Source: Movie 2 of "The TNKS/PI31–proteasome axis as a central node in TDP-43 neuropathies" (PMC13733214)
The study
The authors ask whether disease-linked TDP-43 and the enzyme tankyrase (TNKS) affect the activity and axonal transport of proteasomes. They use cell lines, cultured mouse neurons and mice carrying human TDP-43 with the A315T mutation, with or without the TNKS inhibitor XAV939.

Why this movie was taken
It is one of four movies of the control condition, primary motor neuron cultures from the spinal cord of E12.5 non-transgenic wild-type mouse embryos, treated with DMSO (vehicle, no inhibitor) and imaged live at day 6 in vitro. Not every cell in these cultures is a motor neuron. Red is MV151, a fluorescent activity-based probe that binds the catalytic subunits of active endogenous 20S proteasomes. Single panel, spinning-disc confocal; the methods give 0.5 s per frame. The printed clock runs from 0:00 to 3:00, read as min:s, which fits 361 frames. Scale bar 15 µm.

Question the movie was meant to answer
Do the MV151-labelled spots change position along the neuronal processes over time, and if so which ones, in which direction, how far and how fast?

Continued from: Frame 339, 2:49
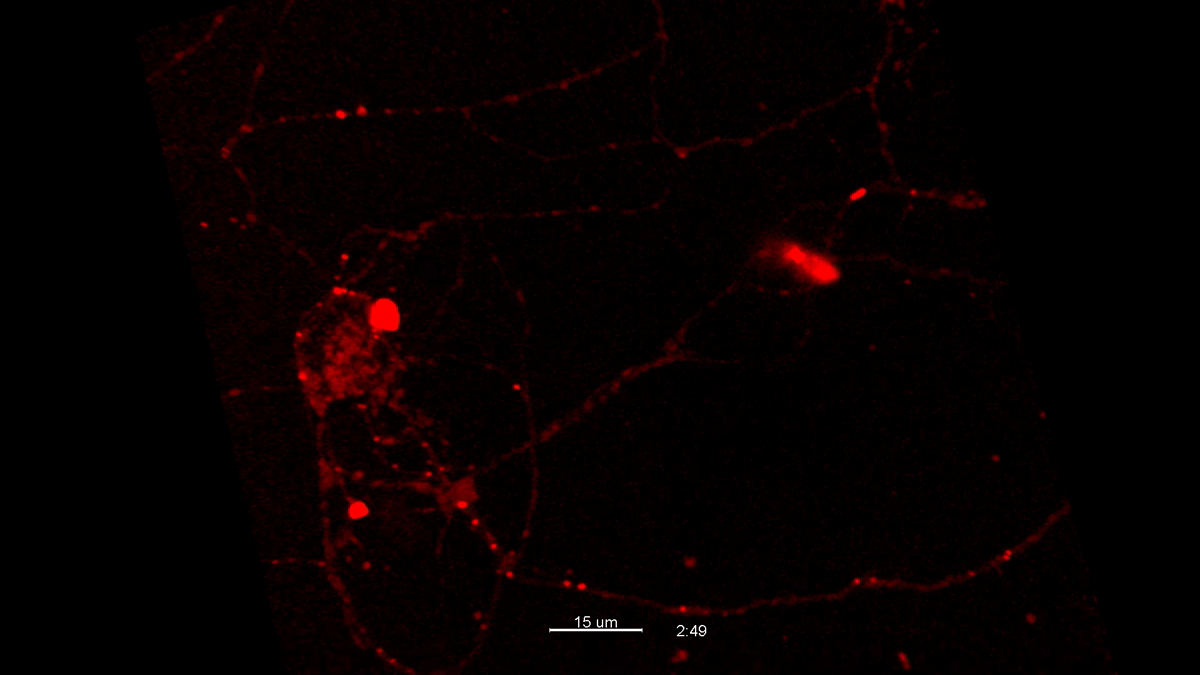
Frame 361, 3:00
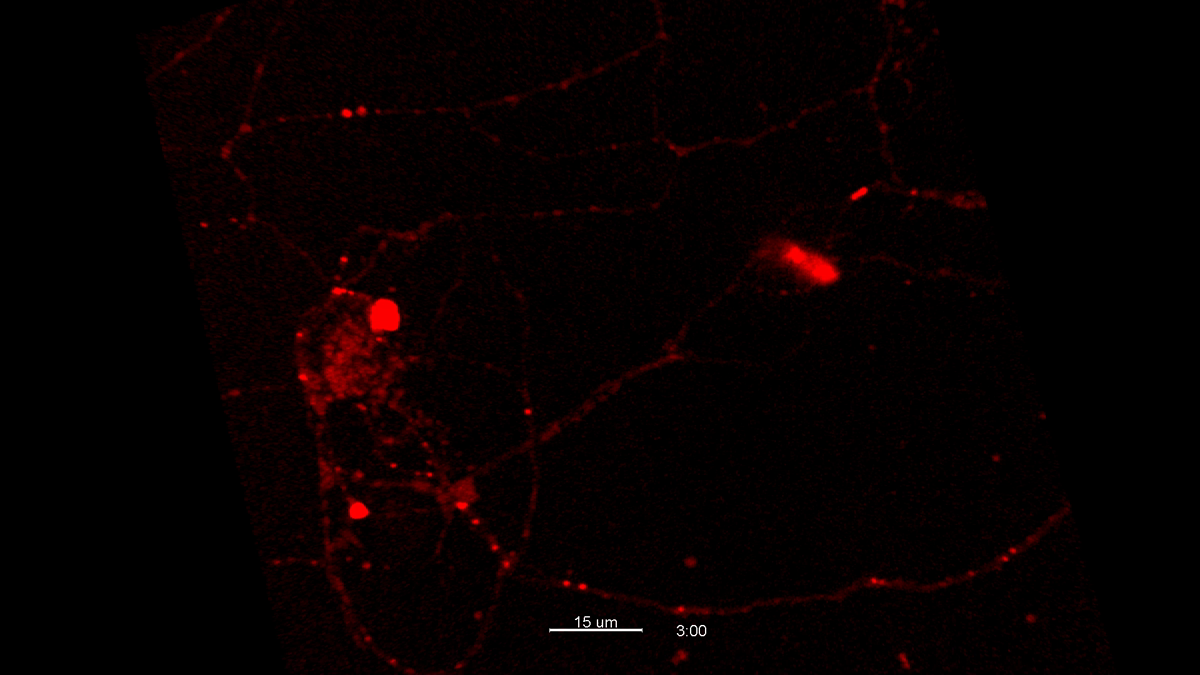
The longest-parked labelled proteasome cluster, beside the soma, now leaves its waiting site and heads along the curved neurite toward the lower junction. It covers about 4.5 µm, slowly at first, then near 0.5 µm/s after 2:55. A spot ran this same route early in the movie without stopping, so the track was open all along and the wait belonged to this cargo, whose motors probably re-engaged.

Below the soma, two spots move hubward one behind the other, by about 5 and 4 µm, past puncta that stay put. The spot approaching the lower junction creeps about 2 µm into it. On the outer long neurite, the joined pair separates again by nearly 2 µm, which favours parked neighbours over fusion. The bright upper-neurite cluster creeps 1 µm and still stops short.

Over three minutes, these wild-type processes show many stationary clusters plus others making stop-and-go, bidirectional runs, usually 0.2-1 µm/s and in a few cases tens of micrometres long. That pattern suggests motor-driven transport, but axonal polarity, motor identity and membrane attachment remain untested here.

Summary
These neurons hold labelled proteasomes in the soma and in clusters along their neurites, probably to degrade proteins locally. Many clusters hold still, while others move in independent stop-and-go runs, probably on microtubule motors. Beside the soma, one spot passes a parked partner at 0:09-0:10 and runs some 35 µm along the curved neurite to the lower junction by about 0:44, near 1 µm/s. Above the soma, one cluster runs about 12 µm inward and meets the soma-edge puncta by 0:32. Its bright neighbour follows from 0:47, mostly after 1:33, creeping about 14 µm. Puncta also travel along the soma's rim, so neurites may simply cross this cell.

In the upper neurite, a bright cluster advances nearly 13 µm by 1:11, waits, backs up about 3 µm from 1:29 to 2:06, then returns; a faster small spot comes the other way from 2:13. On the long lower neurite, one spot runs outward about 46 µm between 0:12 and 2:42, while others go inward from the first seconds on. The joined cluster there splits by 0:52 and settles as a near-fixed pair. Clusters leave a stopping place below the soma from 1:13 onward, and the parked cluster beside the soma leaves after 2:49. Fixed neighbours rule out sliding of whole neurites.

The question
Partly answered. The movie clearly shows labelled clusters changing position, and 0:00, 0:27, 1:12, 2:12 and 3:00 together show the upper-neurite cluster advancing, retreating and returning beside a fixed neighbour. Single moves are usually 2-10 µm at 0.2-1 µm/s, and a few clusters cover 20-46 µm over the movie. The fastest sustained run is about 1 µm/s (0:10-0:42). Inward movement toward the soma is clearest at 0:12-0:32; opposite directions on the long lower neurite are clearest at 0:04-0:12, 0:42-1:00, 1:30-1:40 and 2:04-2:27. Anterograde and retrograde cannot be assigned without an axonal marker or known polarity. Crossings and optical merging make some identities uncertain.

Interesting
1. The brightest upper-neurite cluster moves slowly (mostly about 0.3 µm/s), while smaller spots reach 0.6-1 µm/s. Bright clusters may be larger, high-drag cargo, perhaps lysosomes holding probe. Against a simple rule, the bright punctum above the soma also reached 0.7 µm/s, and bright spots saturate, so their true brightness is unknown. Confidence is low. Test: image MV151 unsaturated with LAMP1 and LC3, and compare brightness with speed.

2. Stopping sites are reused, but parked clusters do not block the track. The upper cluster halts about 2.5-2.8 µm short of the same neighbour at 1:11 and again at 3:00, while moving spots pass the parked cluster beside the soma (0:09-0:10) and pass or exchange with the fixed pair (2:12-2:23). Varicosities, mitochondria or local tethers could hold cargo there. Confidence is moderate for reuse, high for passing, low for cause. Test: mark mitochondria and presynaptic sites, and record longer.

3. Opposite runs share the long lower neurite. Near the junction, outbound and inbound spots use visibly separate strands, so bundled neurites explain at least part of this; farther out, opposing motors or mixed microtubule polarity remain possible. Confidence is high for two-way movement, moderate for bundling near the junction, low for mechanism elsewhere. Test: sparse membrane labelling, ankyrin G, EB3 comets, and acute dynein or kinesin inhibition.

